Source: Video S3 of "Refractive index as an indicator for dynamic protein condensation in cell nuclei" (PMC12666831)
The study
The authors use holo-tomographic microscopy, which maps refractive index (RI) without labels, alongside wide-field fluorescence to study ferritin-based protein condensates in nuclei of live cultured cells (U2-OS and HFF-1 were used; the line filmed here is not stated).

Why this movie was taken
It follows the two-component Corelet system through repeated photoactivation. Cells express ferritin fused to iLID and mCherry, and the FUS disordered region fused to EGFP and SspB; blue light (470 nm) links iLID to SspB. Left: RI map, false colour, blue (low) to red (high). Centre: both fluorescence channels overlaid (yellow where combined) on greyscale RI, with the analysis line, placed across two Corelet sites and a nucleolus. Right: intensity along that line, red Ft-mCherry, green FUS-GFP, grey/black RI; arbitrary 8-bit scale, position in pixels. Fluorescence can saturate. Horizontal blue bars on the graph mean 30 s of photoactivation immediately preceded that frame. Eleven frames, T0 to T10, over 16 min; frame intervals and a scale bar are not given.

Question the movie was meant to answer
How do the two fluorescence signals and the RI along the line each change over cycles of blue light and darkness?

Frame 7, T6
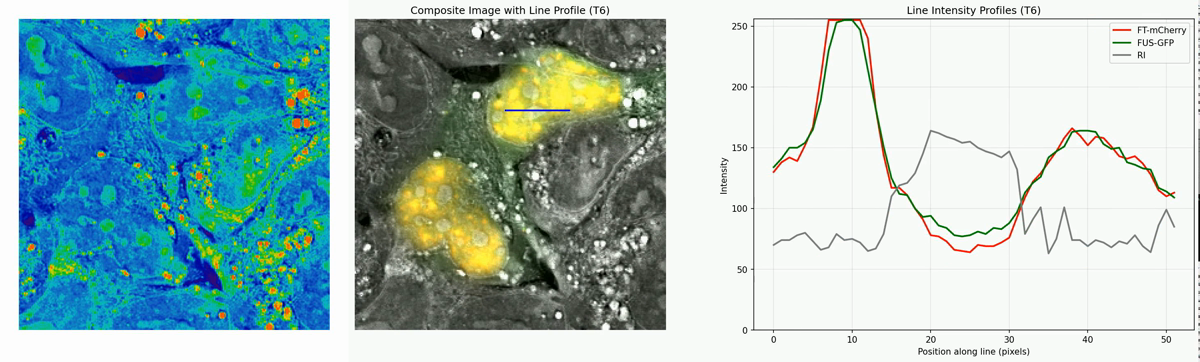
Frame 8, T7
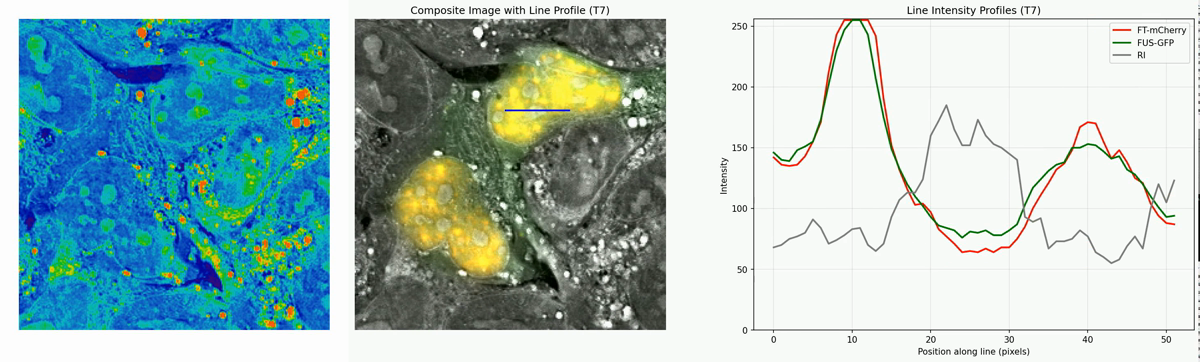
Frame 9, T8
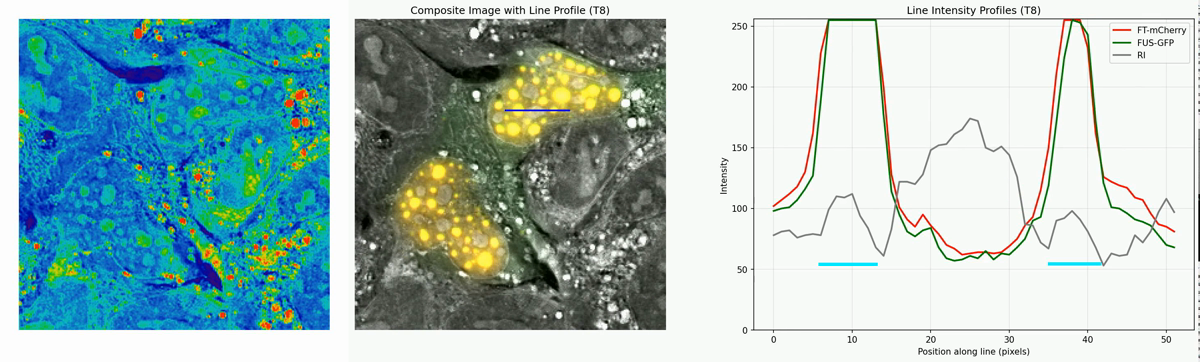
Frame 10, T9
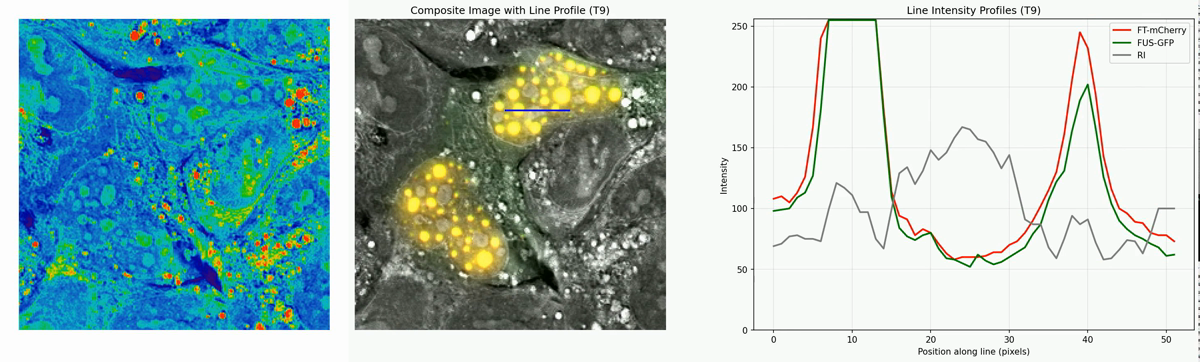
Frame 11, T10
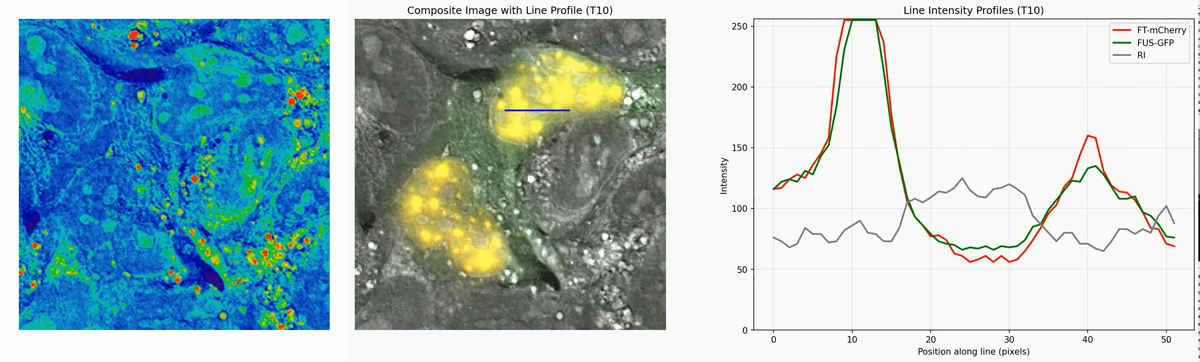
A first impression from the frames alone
Sharp droplets survive, drain and fuse through the unbarred frame after the fourth pulse, unlike the equivalent frame T5. Seen: one minute after T4 the droplets had blurred (T5), but one minute after T8 they are still sharp (T9), the dilute phase at the line's far end is lower still, and some droplets merge. Established: iLID release is much faster than a minute in HeLa cells. Inference: either an unmarked or residual blue exposure occurred before T9, or the assemblies became more stable with repeated cycling, which would be hysteresis. Continued drainage favours activation still being present.

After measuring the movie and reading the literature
Droplets stay sharp after the last light pulse
In both filmed nuclei the droplets are as sharp one minute after the fourth recorded blue pulse as right after it, whereas one minute after the third pulse they had half dissolved; this happened once, its cause is untested, and an unrecorded exposure is somewhat more likely than a memory built up by cycling.

Blue light condenses the ferritin and FUS proteins into nuclear droplets, which should disperse in the dark. The logs and replicate cycles needed to name a cause do not exist here, so the cause is untested.

Seen: one minute after the third pulse (T4 to T5) green droplet contrast fell from 50 to 31 in the upper nucleus and from 43 to 22 in the lower. One minute after the fourth (T8 to T9) it went from 48 to 51 and from 42 to 44; 47 of 54 droplets stayed in place. The stamped steps are equal, and no record marks a pulse between T8 and T9. T9 is not a repeated frame. This is one event in two nuclei of one field. By T10 the droplets have blurred.

Two parts of the original finding shrink. General drainage is not supported: droplet-free pixels change x1.00 and x0.99 in green and x0.97 and x0.95 in red, and the fall at the line's far end is matched by one in the dark between T6 and T7. Fusion rests on two pairs seen by eye, one per nucleus.

What is missing at T9 is the quick first loss. It occurs in 4 of the 5 light-to-dark steps I could see, including both pulses in the independent cell of Video S4, where 210 s of light raised the level that remained but did not remove the loss. I therefore favour renewed or prolonged activation that was not recorded, at about 60%. Against it: no record shows a pulse, the lamp was off during the T9 capture because lamp light saturates frames, the dilute phase did not drain as it did at the double pulse T3-T4, and the green/red ratio gives no sign of an extra pulse.

Memory from cycling, about 25%, is supported by T10 keeping more contrast than T7 and by the paper's persistence after 10-20 min of light. It must explain why T5, after two closely spaced pulses, dissolved while T9, with one more, did not. A wrong time stamp takes most of the rest.

The paper partly contains this. Fig. 4B plots high RI at 13 min; Fig. 4A omits T9; the text names T9 in neither of its example lists and says RI falls immediately in the dark. Fig. 3 shows another cell at one time. Searches found no matching short-cycle result, though the original Corelet paper was not reached. The use of this finding is as a caution: T9 should not count as a dark time point until its illumination is known.

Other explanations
1. Hysteresis/annealing from repeated cycling, about 25%. For: a static dilute level fits a held state; retained fraction rises with dose in Video S4 (0.40 to 0.48); T10 at 4 min keeps contrast 38.5 against 29.7 for T7 at 3 min; source shows persistence after 10-20 min of light. Against: T5 followed two closely spaced pulses (100 s total) and dissolved, T9 had only one more 30 s pulse (130 s); even 210 s in one go did not prevent the quick loss in Video S4, although that is another, lower-condensing cell.
2. Timing or labelling error (T9 taken sooner than stamped), about 12%. For: 47 of 54 droplets unmoved, dilute level unchanged. Against: stamps 12 and 13 min; two apparent fusions.
3. Focus, scaling or repeated frame, about 3%: two colours and the authors' RI plot agree; T9 differs from T8.

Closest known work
Nearest opened: PMC12666831, the source itself. Same recording, the 13 min RI point plotted, fluorescence retention after cycling reported, and persistence after 10-20 min of light reported. Left as new: only the remark that T9 breaks the stated rule of immediate RI loss, once. 
PMC11018775 (opened at selected passages): optoMCP-FUS clusters dissolve after light is withdrawn; different construct and cells, no cycle comparison in the passages read. 
PMC12236490 (abstract only): FUS condensation persists after a transient PAR trigger; different trigger, no light cycling. 
The original Corelet paper and the earlier FUS optogenetic work are known only through the source's discussion; my searches did not find them.

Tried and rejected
Measurements against my own reading: dilute drainage T8-T9 absent in green (x1.00, x0.99) and small in red (x0.97, x0.95), so the T3-T4 analogy in my first draft is withdrawn; the far-end fall is matched by a dark-frame fall T6-T7. T10 retains more contrast than T7, which favours memory. Green/red ratio, meant as a bleaching clock for a hidden pulse, rose from 0.865 to 0.881 at T9; it gives no sign of an extra pulse but is confounded by saturation.
Failed: RI contrast from false colour did not separate known condensed from dispersed frames, so Fig. 4B is used. Merger detector found none of the two fusions seen by eye. First line-plot script failed, repeated with success.

